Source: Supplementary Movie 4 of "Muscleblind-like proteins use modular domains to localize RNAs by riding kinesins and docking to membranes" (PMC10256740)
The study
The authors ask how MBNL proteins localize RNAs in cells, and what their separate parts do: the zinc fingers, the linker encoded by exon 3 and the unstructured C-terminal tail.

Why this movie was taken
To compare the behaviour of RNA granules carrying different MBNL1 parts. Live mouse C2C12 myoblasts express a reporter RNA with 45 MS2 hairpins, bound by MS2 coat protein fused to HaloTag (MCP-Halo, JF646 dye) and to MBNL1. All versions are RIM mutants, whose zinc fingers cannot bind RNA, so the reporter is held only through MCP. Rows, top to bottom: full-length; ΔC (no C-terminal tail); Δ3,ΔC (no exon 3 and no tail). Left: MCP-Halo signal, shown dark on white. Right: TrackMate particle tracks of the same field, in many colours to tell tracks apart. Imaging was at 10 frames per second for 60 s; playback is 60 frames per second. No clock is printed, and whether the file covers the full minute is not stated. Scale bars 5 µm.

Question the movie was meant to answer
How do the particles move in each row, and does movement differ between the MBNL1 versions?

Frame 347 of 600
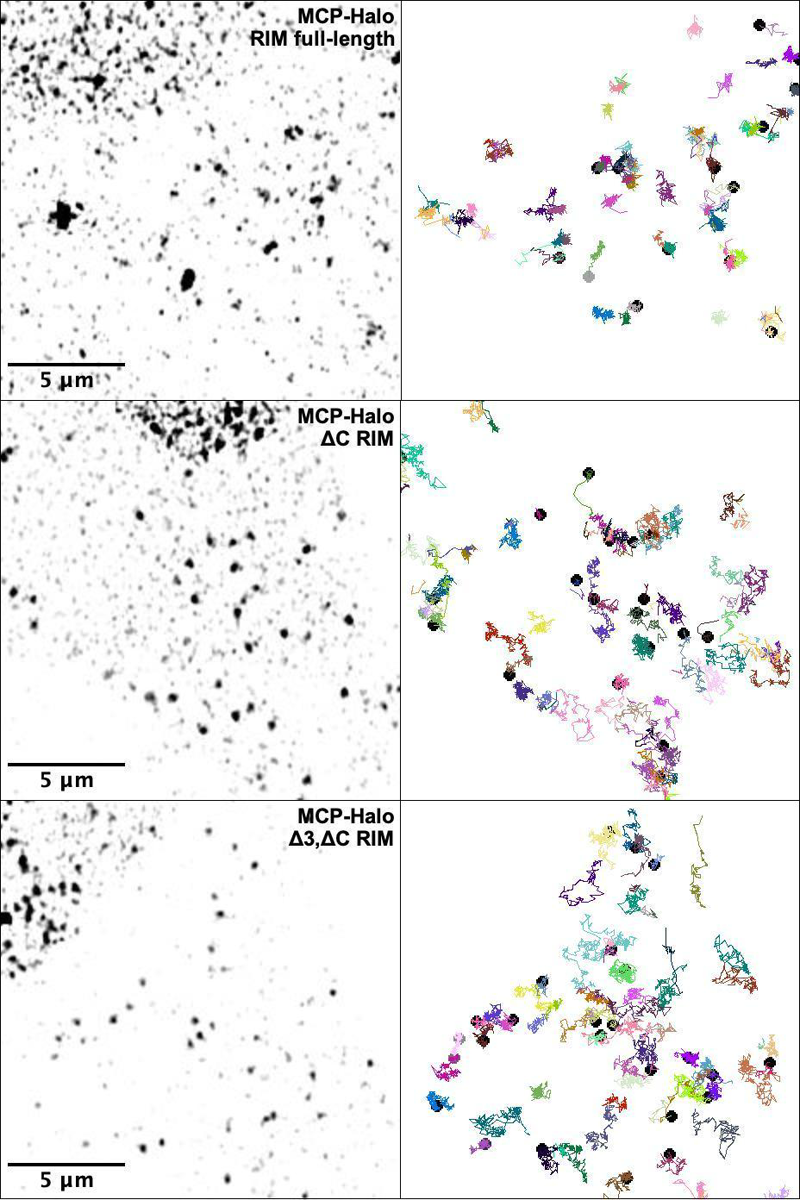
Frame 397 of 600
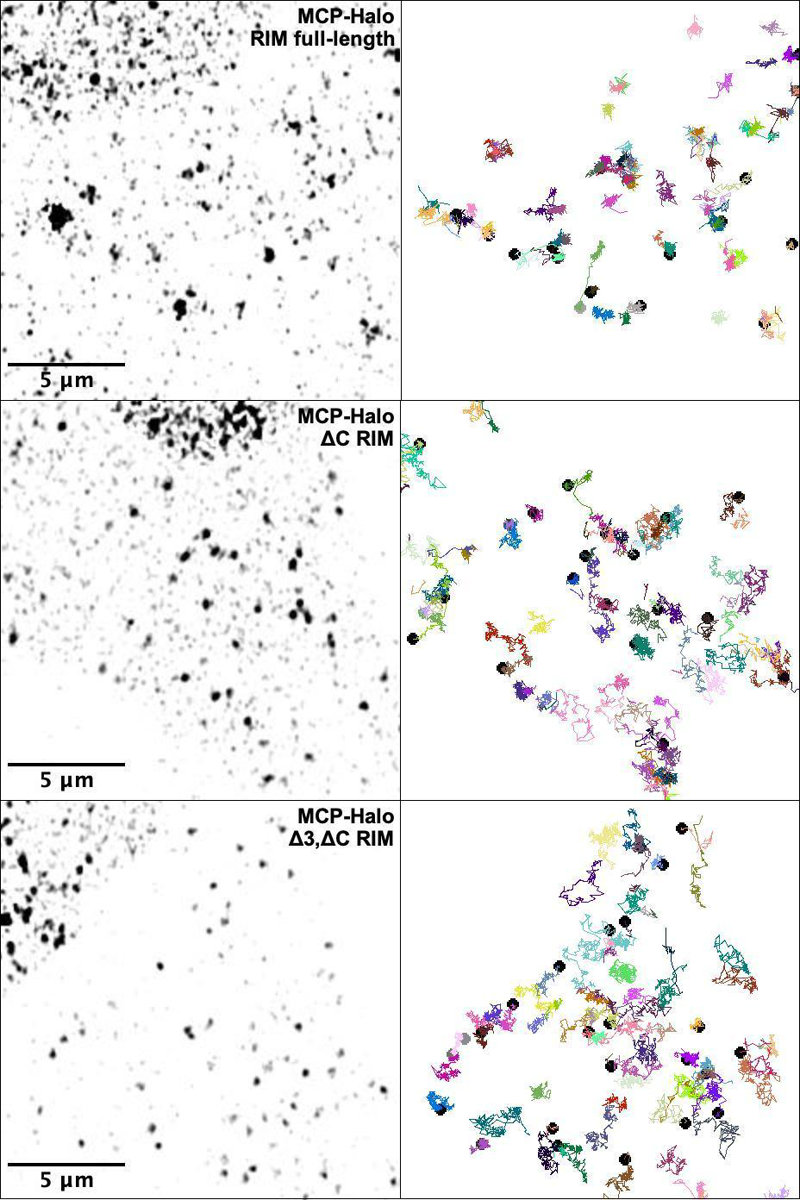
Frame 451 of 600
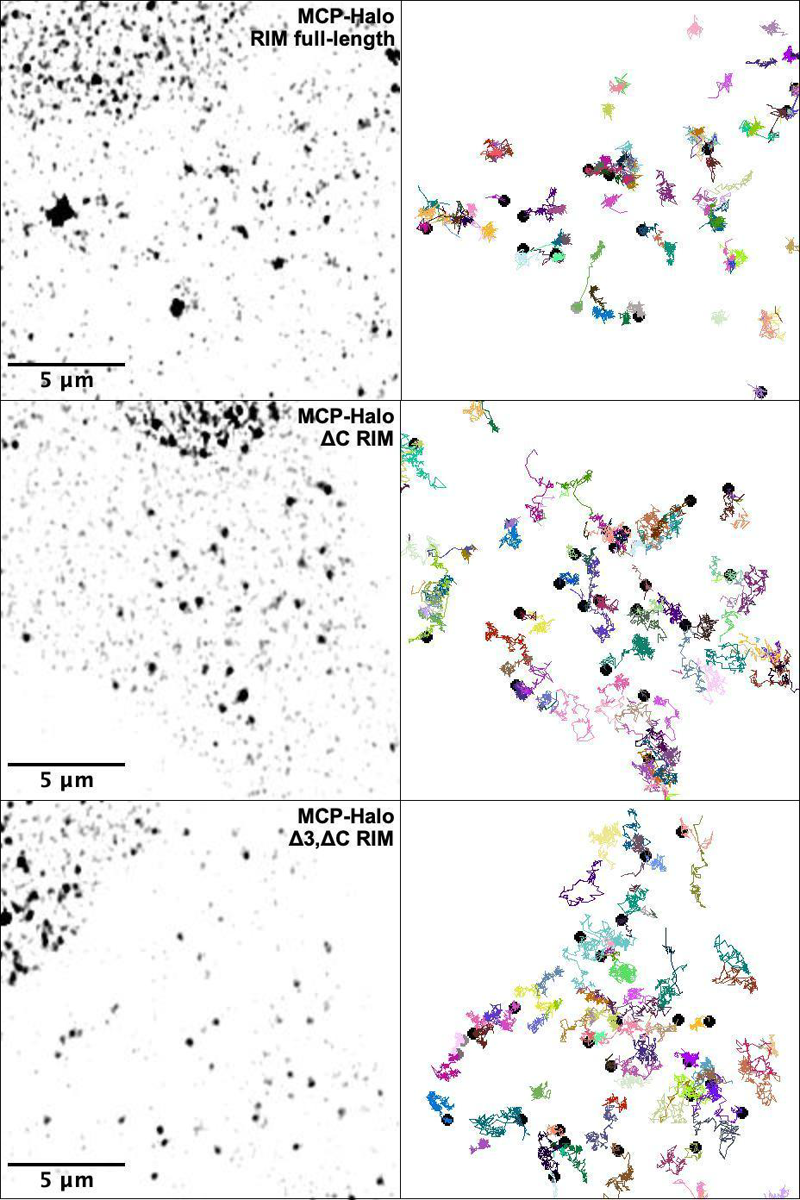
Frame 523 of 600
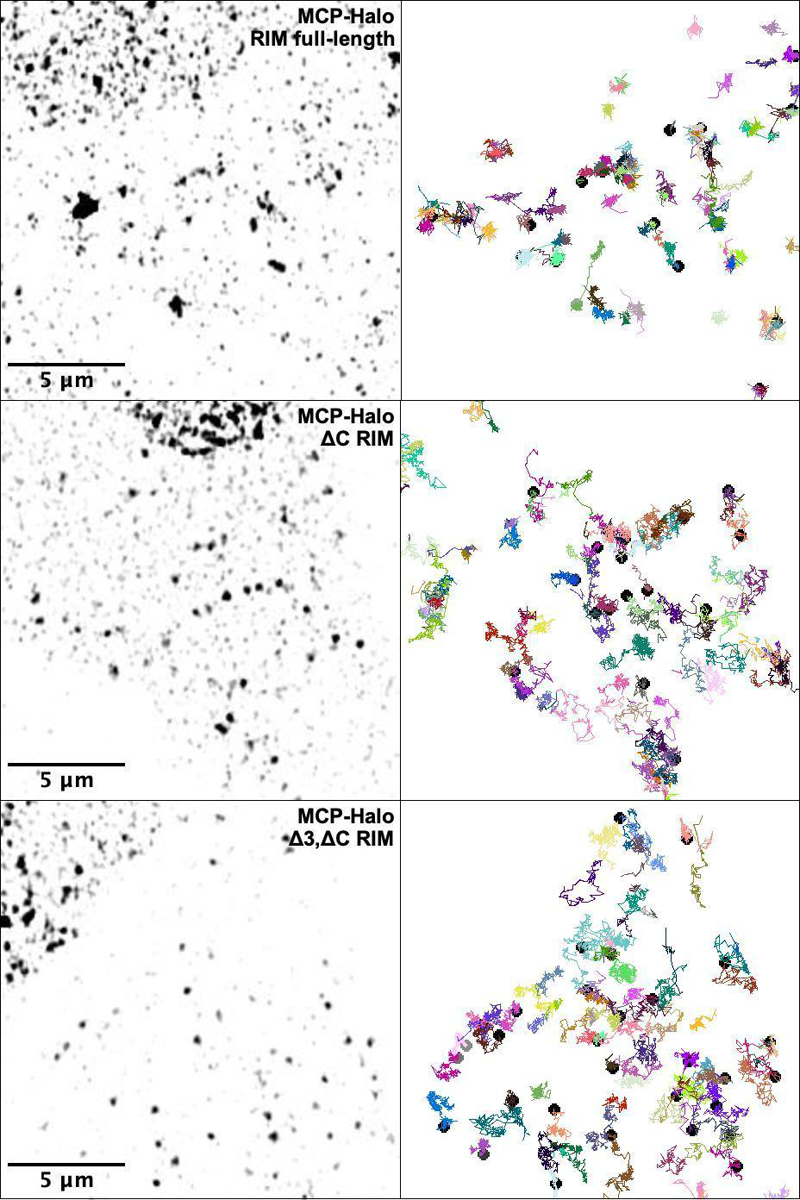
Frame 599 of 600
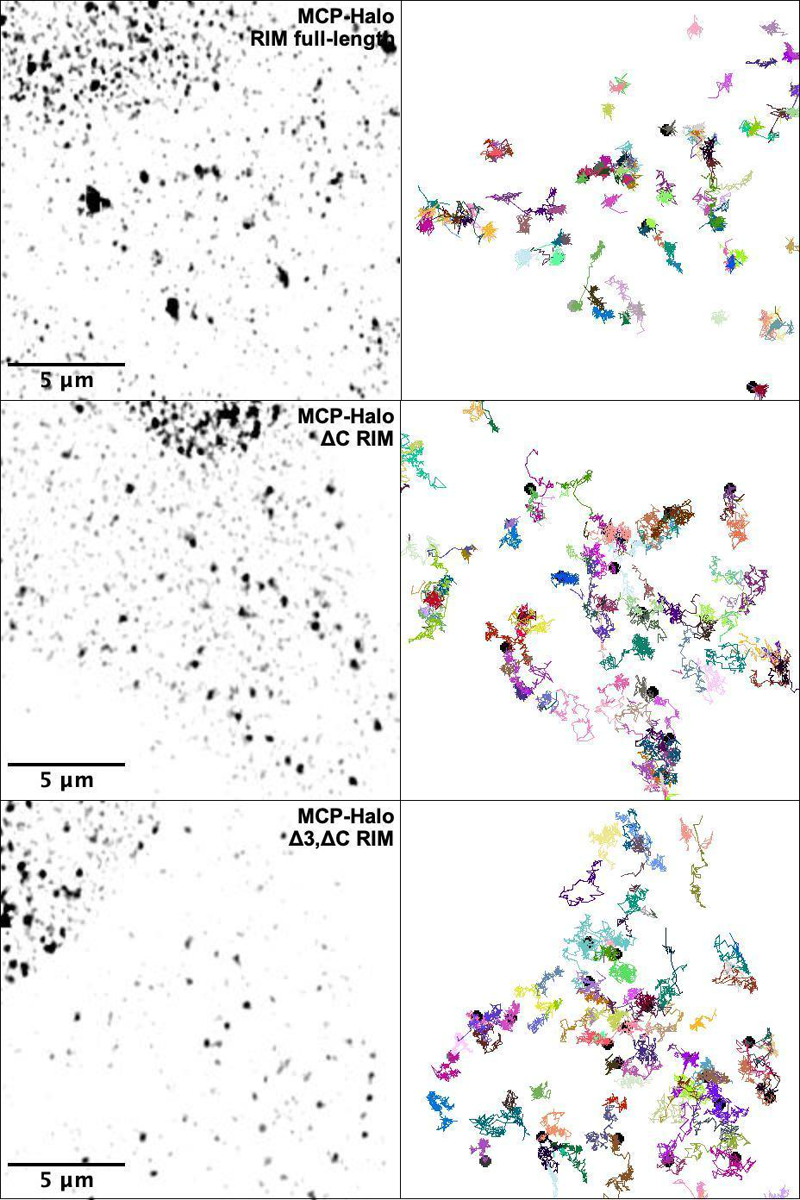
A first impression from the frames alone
A large full-length assembly switches once from long hold to a run of about 2.5 µm, then is held again for over 20 s. Seen: the cluster stays put until about 32 s. It then travels away from the crowded patch as one body, elongating along its path (frames 325, 342, 347, 359), and sits at its new place to the end, often lobed. The largest cluster hardly moves during the run, so field drift fails. Inference: the displacement is far outside its own earlier jitter, so either a motor won briefly against a tether, or a stretched tether or scaffold released and the group was recaptured. Such a run is unexpected for the version that explores least, and suggests holding and transport can act on the same assembly.

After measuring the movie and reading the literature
A parked RNA cluster moves once, then parks
In one muscle-precursor cell, one of three large clumps carrying a full-length RNA-anchoring protein stayed nearly still for half a minute, ran about 2.5 micrometres in a straight line in 3 seconds, and then stayed put for 24 seconds; what moved it was not tested.

First, the limits. This is one run, by 1 of 3 large clusters tracked, in the only full-length cell available. No filament, motor, organelle or membrane is labelled and no drug was used, so cause cannot be tested here.

The event itself is real. The middle cluster was tracked through all 600 frames. For 32 s it wandered slowly by about 0.6 µm; from 32.4 to 35.4 s it moved 2.55 µm away from the nucleus, with straightness 0.99; for the remaining 24 s it never moved more than 0.31 µm in 3.5 s. The kymograph is one unbroken band, and the authors' track follows it. Nucleus and background were still and the other two clusters moved under 0.3 µm. Recombining its earlier motion never gave more than 0.77 µm. Elongation along the path is present but modest, and began before the run. The largest cluster is still only during the run; later it drifts over 1 µm.

The first reader left motor and tether release open. A stretched tether should slow as it relaxes. This cluster went at 0.59 µm/s, then 1.77 µm/s, then stopped; relaxation fits far worse than two constant speeds. That favours a motor, directly or through a carrier, but does not exclude stepwise release or sweeping by a filament. The speeds fit MBNL1 granules in neurons.

Two of the reader's inferences need narrowing. The run is not surprising for full-length: RIM zinc fingers still recruit kinesin tails, and the authors report mostly anchored granules with rare directed motion in these cells. Nor do long runs mark full-length: straight candidates over 1.5 µm were 2 of 127 tracks there, 20 of 188 in ΔC, 5 of 159 in Δ3,ΔC and, against a zinc-finger cause, 6 of 95 with MCP-Halo alone (automatic, mostly unchecked). Held-run-held was found once in full-length and once, ambiguously, in ΔC, where two dim particles seem to cross. So the tail's part in the holding is untested.

Fig. 6b shows this field with what appears to be this track, unremarked, and Fig. 7d draws transport and anchoring as one model. KIF1C-dependent straight runs of MS2 RNAs in mouse fibroblasts are published.

What is left as new is one measured example of a large RNA-MBNL1 assembly that holds, runs and holds again. To go further: raw movies of more full-length cells, tubulin and membrane labels, nocodazole, and runs counted per cluster-minute against MCP-Halo alone.

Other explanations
1. Passive sweeping by a bending or sliding filament or a moving organelle/ER, about 15%. For: carriers are unlabelled; two speed phases. Against: no visible neighbour moves with it. Not testable here.
2. Release of a stretched tether (elastic recoil), about 10%. For: one abrupt move after a hold. Against: recoil should slow down; this speeds up threefold and the relaxation fit degenerates. Stepwise release of several tethers is not excluded.
3. Free diffusion or local flow, about 3%. Against: straightness 0.99; shuffle maximum 0.77 µm; neighbours still.
4. Drift, or one cluster fading as another appears, about 2% together. Against: nucleus shift 0-0.3 px; continuous kymograph; maximum step 0.25 µm; authors' track.

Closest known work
Nearest: PMC10256740 (source; opened): rare directed motion among mostly anchored MBNL1 granules in the same cell type, and a model of kinesin transport plus membrane anchoring. Left as new: a description and measurement of one large assembly doing both in turn.
PMC8594469 (opened in passages): MS2 reporter mRNAs in NIH/3T3, 1 min movies; about 3-6% of tracks long and directed, lost in nocodazole; runs depend on KIF1C; co-transport at 2.6 µm/s. Same: rare straight runs of MS2 RNA. Differs: single mRNAs with localizing 3'UTRs, no MBNL1 tether, no hold on both sides described in the passages read.
PMC6639073 (opened in passages): most localized RNAs static or oscillating over 20-30 s, with a small subset behaving differently; clusters form at protrusions. No MBNL.
PMC6890474 (opened in passages): RNA granules both co-traffic with and sit beside lysosomes. Different tether (ANXA11).
PMC12937800, PMC5111058 (abstracts only): run-and-pause motion is general for motor cargo.

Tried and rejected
Drift, identity swap, random walk and simple recoil were tested and rejected. The same linking tracker was run on five fields, with this run as positive control (recovered: 2.51 µm in 3 s). Straight >1.5 µm/3 s candidates per tracks of at least 3 s: full-length 2 of 127, ΔC 20 of 188, Δ3,ΔC 5 of 159, MCP-Halo 6 of 95, +C-terminus 2 of 130. Held before and after: full-length 1, ΔC 1, others 0. The ΔC case (frame 183, 1.91 µm) looks in its kymograph like two dim particles crossing or merging, so its identity is uncertain, but it is a possible held-run-held without the tail. 'Held' needs at least 5 s on each side, and only 15, 27 and 20 tracks last 13 s in the three rows, so absence in short tracks means little. A faint possible second passenger on the path was not supported by stills. Checks returned no output.

